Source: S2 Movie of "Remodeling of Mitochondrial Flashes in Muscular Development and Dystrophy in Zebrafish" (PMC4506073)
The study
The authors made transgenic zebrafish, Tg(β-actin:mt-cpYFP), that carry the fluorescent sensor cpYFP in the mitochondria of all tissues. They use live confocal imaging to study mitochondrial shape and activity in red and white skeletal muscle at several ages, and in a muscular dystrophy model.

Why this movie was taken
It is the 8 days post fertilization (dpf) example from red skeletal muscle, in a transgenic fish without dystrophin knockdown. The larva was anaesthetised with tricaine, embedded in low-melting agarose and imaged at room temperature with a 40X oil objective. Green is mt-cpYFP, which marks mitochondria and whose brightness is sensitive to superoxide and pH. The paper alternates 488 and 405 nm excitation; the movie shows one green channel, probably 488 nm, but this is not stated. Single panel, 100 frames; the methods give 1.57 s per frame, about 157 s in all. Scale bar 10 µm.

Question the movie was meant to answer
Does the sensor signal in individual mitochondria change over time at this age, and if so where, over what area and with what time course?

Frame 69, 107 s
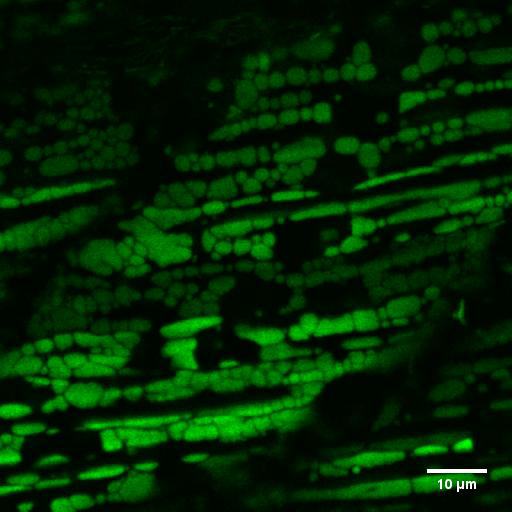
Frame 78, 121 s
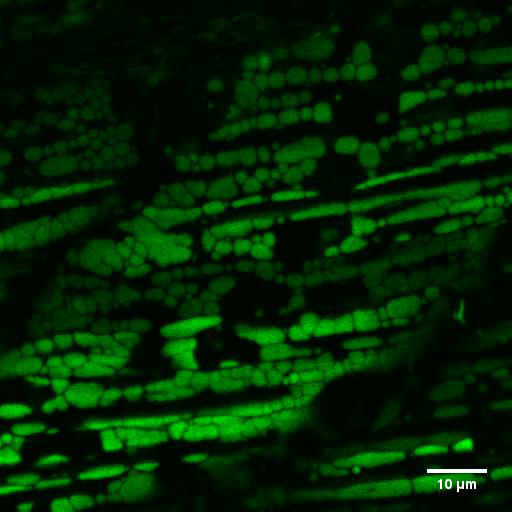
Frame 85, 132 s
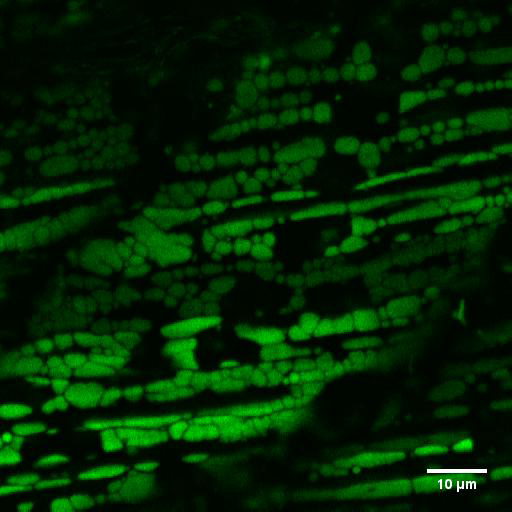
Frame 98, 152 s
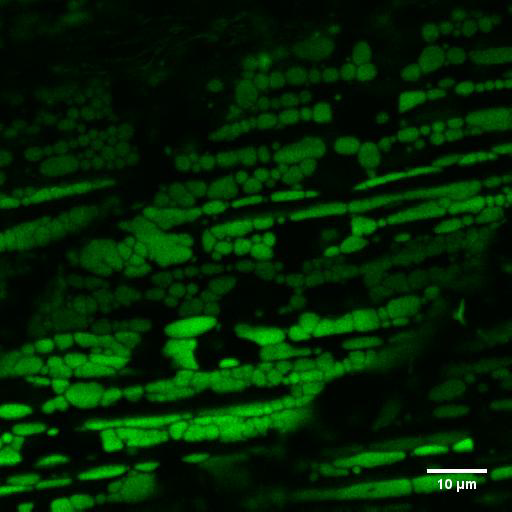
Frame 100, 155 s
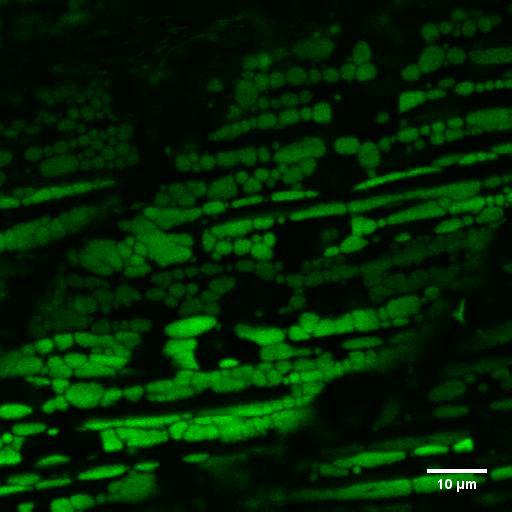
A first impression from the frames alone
A mitochondrion rounds up in two stages: a slow prelude, then fast end-to-end shortening with only a modest sensor rise. In the frames the mitochondrion first steps up by under 10% near 104 s and looks slightly thicker and a little shorter from about 110 to 132 s. Between 137 and 148 s it draws in both ends, shortening by 15-20% and widening, while its signal rises by just over 10%. Its outline area hardly changes, and the form holds to the end. The mitochondrion pressed beneath it barely changes, so tissue movement or focus is unlikely. The background describes brightness events, not shape change. Inference: the early step may be a subthreshold priming phase (ion and water entry, partial depolarization, or loss of cytoskeletal tension) before a threshold-like collapse of the rod shape. Redox-linked rounding is known in mouse axons, but a prelude of about 30 s is not explained here.

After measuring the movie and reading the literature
A mitochondrion shortens and fattens as it flashes
In a live zebrafish larva, one long muscle mitochondrion brightened in several steps and, during the last ones, shortened by a sixth and thickened by a fifth within about ten seconds; this fits the known shape change that can accompany mitochondrial flashes, and a separate slow warning stage is not established.

The cause of this event cannot be tested from the movie: there is no membrane-potential dye, no 405 nm channel, no z-stack and no drug, and recording stops about ten seconds later.

What is seen: the rod-shaped mitochondrion beside the dark gap, about 9.9 by 2.0 µm, shortens 17% and widens 21% between frames 87 and 95 (135-148 s), with its outline area down about 3%. Both ends draw in and the sides bulge. Field drift is negligible, the neighbour beneath hardly changes, and a fixed threshold gives the same shortening. Twenty-six non-flashing mitochondria never approach this.

The slow first stage is weaker. A 3% shortening and 7% widening before frame 87 exceed the rod's own noise, but that shortening is within the drift of the 26 non-flashers over the same frames, though none of their 10 elongated members shortened that much. By another width measure the thickening is under 2%. I do not count it as an established stage. The brightness is also not one small step and one modest rise. It is a staircase, at frames 46, 68, 87-88 and 92, and the first step changed no shape.

Is shape change part of flashing here? Sometimes. Of 43 isolated mitochondria 17 flashed, and 3 of those 17, the rod included, both shortened and widened beyond the non-flasher range; 9 did neither. One of the three, at (401,237), shortened about 15% in a single step with a 45% flash, without prelude, and then partly re-elongated over 100 s. The crescent across the gap only thickened. A flash is therefore not sufficient, and a prelude not necessary.

The best explanation is flash-linked rounding, probably through water entry: a spheroid estimate gives 12-35% more volume at nearly fixed surface. That is inference from one plane. Shortening by depolarisation without swelling, seen with an uncoupler (PMC5762872), remains open.

The source paper already says that mitoflashes can come with swelling that looks like contraction, cites its 2 dpf movie, and treats it as an artefact. All six figures were viewed. Fig 3A shows this field without contouring the rod, and no figure plots shape. The supplementary figures were not available. Mouse axon mitochondria are reported to show single and repeated redox or pH events with shortening and re-elongation (PMC4802380).

What is left is a clean, measured example of a known behaviour. The idea that successive flashes add up rests on one organelle. The 2 dpf movie could not test it.

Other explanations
1. Rounding after depolarisation without swelling, as with CCCP (PMC5762872). For: outline area hardly changes. Against: only a model-based volume gain. 15-20%.
2. Two-stage collapse after a subthreshold priming phase, the reader's idea. For: the rod's own length and width drift before f87. Against: the shortening is within non-flasher drift, brightness steps began at f46, and (401,237) shortened in one step without a prelude. n=1. 10%.
3. Tilt or retraction out of plane. For: one section only. Against: width grows about 30% overall, in-plane summed signal rises about 17%, neighbours and field hardly move. 5%.
4. Threshold, blooming or saturation. Against: relative and fixed thresholds agree; the right-hand flasher changed length only +2.5 to +4.4%. Under 2%.
5. Trigger from the crescent's flash. Against: it starts at f89, after the rod's f87 step; flashes are frequent (17 of 43 isolated mitochondria), so coincidence suffices.
6. Light damage from continuous scanning could underlie the flashes; untested.

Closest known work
Nearest: PMC4802380 (opened by passages): mouse axon and synaptic mitochondria show single, double or multiple redox/pH events with shortening and re-elongation; short ones round up. Same: repeated events in one organelle with shape change and recovery. Differs: axon, roGFP/SypHer. 
PMC4506073 (opened, source): same tissue and sensor; names swelling that looks like contraction, unmeasured.
PMC5762872 (opened by passages): uncoupled mitochondria shorten along the long axis without fission; drug-induced, cultured cells, minutes.
PMC2946926 (opened by passages): mouse muscle; the same cluster flashes several times with identical shape, which speaks against shape change as a rule.
PMC3981180, PMC4589561, PMC13192729, all opened by passages: pH flashes, in vivo muscle mitoflash area, matrix volume; no flash-linked shortening in the passages read.
The first axonal "contraction" paper (reference 8 of PMC4802380) was not opened.
Left as new: only a measured length and width time course of such an event in a zebrafish muscle mitochondrion.

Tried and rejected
Drift, repeats and global brightness change: excluded. First census of 493 regions gave 111 candidate steps but shape values contaminated by touching neighbours; replaced by the count of 43 isolated mitochondria with a non-flasher null, which detects both the rod and (401,237). Fits in a check for the crescent, f5, f50, dot and sphere merged with neighbours and were discarded; the crescent was redone in a check, and the dot reappears isolated in a check.
Went against my first reading: shape change is a minority companion of flashes (3 of 17 shortened and widened; 9 of 17 neither), and the prelude's shortening is within the non-flasher range. Shortening alone in (455,123) and (264,62) is accompanied by area loss of 9-14%, so may be focus or segmentation. (501,472) drifted about -2.5% in length. S1 events: no measurable rod.

